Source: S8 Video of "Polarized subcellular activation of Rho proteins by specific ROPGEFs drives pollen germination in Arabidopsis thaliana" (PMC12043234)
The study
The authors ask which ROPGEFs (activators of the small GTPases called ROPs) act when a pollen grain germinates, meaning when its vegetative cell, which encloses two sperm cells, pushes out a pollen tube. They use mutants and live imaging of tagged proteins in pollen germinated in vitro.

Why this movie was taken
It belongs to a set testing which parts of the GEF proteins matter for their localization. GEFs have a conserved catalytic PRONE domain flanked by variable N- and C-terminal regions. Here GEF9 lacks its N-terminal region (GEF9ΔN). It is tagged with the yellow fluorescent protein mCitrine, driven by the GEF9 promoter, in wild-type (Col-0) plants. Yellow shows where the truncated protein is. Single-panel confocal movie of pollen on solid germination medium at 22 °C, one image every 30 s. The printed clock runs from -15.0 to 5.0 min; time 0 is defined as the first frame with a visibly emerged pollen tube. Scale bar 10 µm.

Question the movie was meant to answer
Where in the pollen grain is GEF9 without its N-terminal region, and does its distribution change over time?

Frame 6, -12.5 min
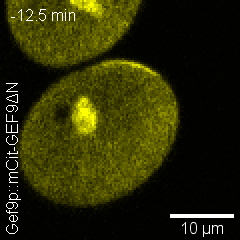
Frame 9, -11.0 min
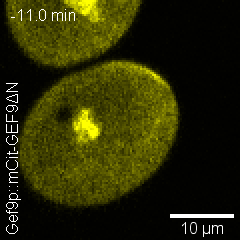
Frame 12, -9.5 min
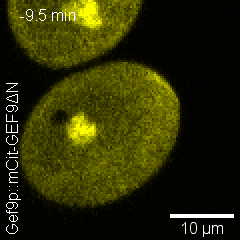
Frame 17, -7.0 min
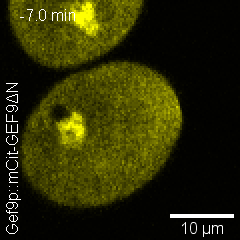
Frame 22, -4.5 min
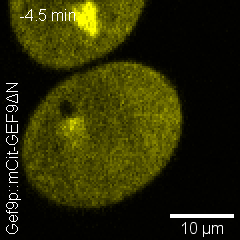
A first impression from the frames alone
The GEF9ΔN domain is repeatedly lost and rebuilt, alternating between two neighbouring cortical territories. Seen: a cortical arc appears on the shoulder (-13.5 to -11 min), moves to the end (-9 to -6 min) and disappears. It returns on the shoulder at -2.5 min, at the corner or end at -1.0 to 0.5 min, and on the shoulder again at 1.5 and 3.5 to 4.5 min. The background does not predict this back-and-forth. Established: GTPase patches in other polarizing cells can wander or oscillate when positive feedback competes with inactivation. Inference: without the N-terminus, PRONE-dependent recruitment may start a patch but fail to anchor it, so two nearby sites compete. Rolling of the grain in a single plane could imitate part of this, since edge sharpness changes with some losses. The first shift, before about -7 min, comes before the clearest signs of rolling and is the strongest evidence.

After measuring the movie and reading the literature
Pollen polarity patch slides, fades and restarts
In the one pollen grain filmed, a patch of a shortened polarity protein slid along the cell edge, faded and reappeared near where it began; full-length GEF8 did much the same in its one grain, so the shortening is not the evident cause.

What could not be tested comes first. There is one GEF9ΔN grain, one optical plane, no membrane marker and no z-stack. Cause is therefore untested, and 'lost' means undetected in this plane.

A pollen grain must choose where its tube will break out. Here the GEF9 activator without its N-terminus forms a thin bright arc at the cell edge. The first reader saw it alternate between two territories. Unwrapping the edge frame by frame shows something simpler. In bout 1 the arc slides continuously from the shoulder to the end of the long axis, 16.6 to 2.1 µm between frames 3 and 21. In bout 2 it reappears on the shoulder at frames 22-24 and is at the end by frame 29, with a 4.4 µm step that could be a slide or a jump. Bout 3 stays on the shoulder, weakly. So 2 of 3 bouts travel, both the same way. The claimed shoulder return at 1.5 min is not supported.

Rolling remains a serious rival. The outline turns by no more than 4 degrees and the nucleus and dark spot stay in the plane during bout 1. But the nucleus dims sharply at frames 22-23, when the arc is missing too. Part of the gap may be a plane change.

The explanation offered, failed anchoring without the N-terminus, is not supported. In 1 of 1 full-length GEF8 grain the arc travels 12.7 µm in 4 min, weakens and restarts before the tube emerges, with one step and an initial move the other way. GEF8ΔN shows similar arcs, noisily and in both directions. Thus 2 of 5 other movies repeat it. Three do not: the one full-length GEF9 grain has a stationary arc, the active-ROP sensor only creeps, and GEF9ΔC shows no comparable arc. The stationary GEF9 arc speaks for a GEF9-specific effect, but one grain against one cannot show it.

The paper already reports loss, reappearance and lateral drift for full-length GEF8, GEF9 and GEF11, the drift in about half, with perimeter kymographs. For GEF9ΔN it gives frequency, peak polarity and fixed-site traces, not position. Exploratory GTPase patches are also known in yeast mating.

What remains is small: one N-terminus-free GEF9 grain also drifts and restarts. A fixed origin or direction is weakly supported. No tube is evident by 5.0 min in this plane, despite a clock zeroed on emergence.

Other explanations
1. Rolling, internal movement or focus change carries a fixed patch through the plane (~0.2 as main cause). For: single plane; nucleus dims at frames 22-23 with the gap; nucleus and dark spot shift by ~10-20 px. Against: outline rotation within 4 degrees of the median against about 60 degrees of patch travel; both travelling bouts run shoulder to end; the nucleus and dark spot remain in the plane during bout 1. Out-of-plane rolling was not measured.
2. Loss of the N-terminus fails to anchor a patch so two sites compete (first reader; ~0.08). For: lower maximum polarity for GEF9ΔN (1.34x against 1.44x); the one full-length GEF9 grain is stationary. Against: the one full-length GEF8 grain travels and restarts; no two-site alternation.
3. Noise or display artefact (~0.02): peak excess 0.63 against 0.112; bout 3 alone is weak.

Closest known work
PMC12043234 (source, opened): nearest. Same: loss, reappearance and lateral drift of full-length GEFs. Left as new: only that one N-terminus-free GEF9 grain also drifts and restarts, with positions measured.
PMC6070293 (opened, passages): exploratory Ras1/Cdc42 patch in fission yeast mating that disappears and reappears elsewhere under GEF and Gap1 feedback, contrasted with the wandering budding-yeast patch. Same: mobile exploratory GTPase patch. Differs: organism, ~60 s lifetime, pheromone search.
PMC7464287 and PMC6070580 (not opened, abstracts only): Cdc42 oscillation model; ROP reaction-diffusion patterning in xylem.

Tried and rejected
First segmentation merged the neighbouring grain and text in five frames; replaced by edge-aligned profiles. Rim-minus-deep contrast weakened the later part of bout 1; rim/cytoplasm was used instead, which also rises when nearby cytoplasm brightens. The first multi-movie kymograph failed on undefined edges and was redone. An apparent GEF9 drift (frames 19-31) was not reproduced with a corrected centre; a weak later band near 16 µm (frames 26-28) stayed below threshold. The GEF8ΔN threshold was inflated (0.517), probably by the neighbouring grain. Dark-spot tracking is unreliable in frames 33 and 37-41, where it hit the search-box corner.

